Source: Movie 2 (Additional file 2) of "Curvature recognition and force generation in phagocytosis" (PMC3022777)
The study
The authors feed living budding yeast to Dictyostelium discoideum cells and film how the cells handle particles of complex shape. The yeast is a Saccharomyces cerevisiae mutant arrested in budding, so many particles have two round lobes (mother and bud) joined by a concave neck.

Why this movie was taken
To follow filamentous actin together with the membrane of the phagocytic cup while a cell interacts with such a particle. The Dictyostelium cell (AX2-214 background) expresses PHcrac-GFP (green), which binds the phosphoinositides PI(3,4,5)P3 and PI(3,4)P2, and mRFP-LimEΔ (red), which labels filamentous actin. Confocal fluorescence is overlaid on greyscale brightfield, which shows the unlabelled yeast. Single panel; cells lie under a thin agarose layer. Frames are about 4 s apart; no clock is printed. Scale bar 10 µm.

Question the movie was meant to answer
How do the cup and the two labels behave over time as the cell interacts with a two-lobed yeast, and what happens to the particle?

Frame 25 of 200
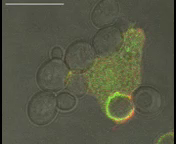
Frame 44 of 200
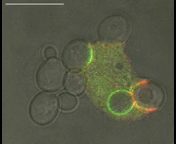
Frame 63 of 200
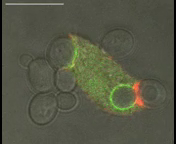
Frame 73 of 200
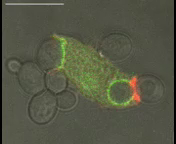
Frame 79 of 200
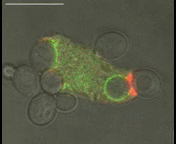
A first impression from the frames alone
PHcrac stays on a held-open cup for about nine minutes, weakest beside the collar, and is lost only after closure. Seen: PHcrac rings the first lobe from frame 25 through the whole collar stage, although cups elsewhere lose it within tens of seconds. The ring is weakest on the collar side for most of this time, fills in there near frame 152, then fades to almost nothing by about frame 168–171. Established: phagosomes normally lose PIP3 soon after sealing. Inference: a stalled but open cup is kept in a signalling state, perhaps because the collar blocks lipid or phosphatase exchange with the plasma membrane, and sealing licenses removal.

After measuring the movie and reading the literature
Half-swallowed yeast keeps its lipid label until sealing
An amoeba stuck for over eight minutes around one lobe of a budded yeast kept a membrane lipid label on that lobe throughout, and lost it within about 40 seconds of cutting the yeast apart; a second movie shows the same order of events, but shallow open contacts can also lose the label quickly, so being open is not enough to keep it.

When a Dictyostelium cell takes in one lobe of a budded yeast but cannot finish, it can stall at the neck, build an actin collar and cut the particle. The first reader noted that the lipid label PHcrac-GFP stays on the enclosed lobe, is faint beside the collar, and vanishes only after closure.

What cannot be tested here comes first: there is no sealing dye, photobleaching or phosphatase marker, so sealing is inferred and no mechanism is shown.

The observation holds. The ring was about 1.3 to 2.4 times cytoplasm from frame 25 to 152, 8.5 minutes, with steady cytoplasm. The collar side was weaker in every frame to 153 and filled in as the outer yeast separated. The ring then fell to cytoplasmic level by frame 161-162, with onset at 152.9 and half-time near 14 s. Part of the gap is the open neck itself, though the actin-rich flanks are also depleted, as the paper reports.

One half of the interpretation survives, narrowed. All 5 lobe-enclosing cups in the two movies kept label while open and in view, two for over eight minutes. Both compartments followed through sealing lost it promptly; the paper's Figure 6a shows another severed lobe dark by 120 s. In one Movie 3 cell, two buds were enclosed by the same time; the sealed one lost label while the open one kept it, and two lobes of different age in the sealed compartment faded together. That speaks against a fixed lifetime, in one cell.

Several results go against a broader claim. All 3 shallow open contacts measured in Movie 2 lost label without sealing, two within about 25 s. So openness is not sufficient, and sealing is not the only way to lose the label; depth, adhesion or retraction may matter. The left bud had begun to decline before sealing. Figure 5e shows active Ras leaving a lobe held at the neck, so other signals need not persist.

The other half, the collar preserving the label, is not supported. One collar-free contact kept label 5.6 minutes, and in Movie 3 the label weakened under a strong collar and rose as it was dismantled. A barrier that sharpens the edge remains possible.

The frames are printed in Figure 2, without comment on persistence in the passages read. The nearest known work is PIP3 retention in cuffed, open macrophage phagosomes, with loss within about a minute of sealing. This is a new case of that kind, with an informative but single same-cell comparison.

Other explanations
1. Collar as diffusion barrier preserving the lipid (reader's version), about 15%. For: an actin cuff is a shown barrier in macrophages; the collar bounds the label; two shallow contacts without a strong collar lost label in 20-25 s. Against: one collar-free open contact kept it 5.6 min; label falls under a strong collar and rises as it is dismantled. May still sharpen the edge. Untested.
2. Retention depends on depth, adhesion or cup advance rather than on openness; label is lost either by retraction or by sealing. About 50%, compatible with the narrow claim. For: all 3 shallow-contact losses came without enclosure, at or near withdrawal of the contact. Against as a full account: the main lobe cup was neither advancing nor retracting for minutes and kept label.
3. Disassembly of collar actin, not sealing, triggers loss, about 10%. For: severing and actin loss are only about 4-5 frames apart. Against: Movie 3's collar disassembles at frames 116-136 without sealing and label increases (n=1).
4. Focus, bleaching or display, below 5%. Cytoplasm steady; lobe still visible and other membrane bright after loss.
5. Collar-side gap is largely geometric (open neck, closed at severing), about 50% for a large share. Against purely geometric: flanks are low and the paper's separate channels show depletion. Red masking is unlikely: green at the red core 105-113 against background 83-84.
6. Fixed lifetime, about 5%. Against: matched buds in one cell differ by at least 90 frames (n=1 pair).

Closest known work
Nearest opened: PMC5897098. Macrophages on Candida hyphae form open phagosomes with an actin cuff; PIP3 is confined to the open cup and segregation lasts up to 90 min; FRAP shows a diffusion barrier; it states PIP3 lasts up to a minute after sealing, then disappears. Same: long retention in a stalled, cuffed open cup; loss soon after sealing. Differs: macrophage, PI(3)P in the open cup, PIP3 enriched at the cuff (1.39), where here it is depleted.
What is left as new: the Dictyostelium time course, the same-cell open/sealed pair (n=1), the label rising as a collar is dismantled (n=1), and collar-side depletion followed to severing.
PMC3694848 (opened): PIP3 and actin in Candida cups and cuffs; PIP3-binding proteins absent from mature phagosomes; mostly snapshots.
PMC2796722 (opened): PHcrac marks nascent and just-sealed Dictyostelium endosomes; no long-stalled cup in passages read.
PMC7614961 (opened): Dictyostelium macropinocytic PIP3 domains last 30-130 s.
PMC5813501 (opened): macropinosome loses PIP3 after closing (schematic); cites ruffle diffusion barriers.
PMC10309190 (opened): yeast phagosomes gain PI(3,5)P2 about 2-3 min after engulfment; PHcrac not found.
PMC7416115, PMC2851664: search entries only. Dormann 2004, a likely prior Dictyostelium time course, is seen only as a reference in a check and could not be read.

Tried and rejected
- 'Any open contact keeps the label' (held in my first draft): rejected. Upper yeast 2.21 to 1.07 (frames 9-14), lower-right mother 2.16 to 0.95 (13-19), and upper-left contact after 5.6 min all lost it without sealing. The first lobe's own early shallow contact also dimmed to 1.34 at frame 12 before brightening.
- Bleaching, duplicate frames, scaling: cytoplasm steady, every frame-to-frame difference at least 2.6, almost no green saturation.
- Red masking green at the collar: not seen.
- Collar strength as a positive predictor: correlations -0.40 (main) and -0.65 (Movie 3). The main-movie value is weak, and both share slow time trends.
- Loss starting before severing: a dip 1.80 to 1.66 in frames 144-149 is within earlier fluctuation; cannot be excluded.
- Left bud decline before sealing (2.9 to 2.1): unexplained.
- Main-movie ring values after frame 161: fit wanders; only visual absence is used.
- Movie 3 right bud end: 2.4 to 1.8 in frames 165-171 as the actin cap clears; incomplete, not counted as a loss.
- Third cell, Movie 3: whole-ring median falls 2.09 to 0.83 in frames 1-34 as the lobe slides out of the field; only the visible arc is used.

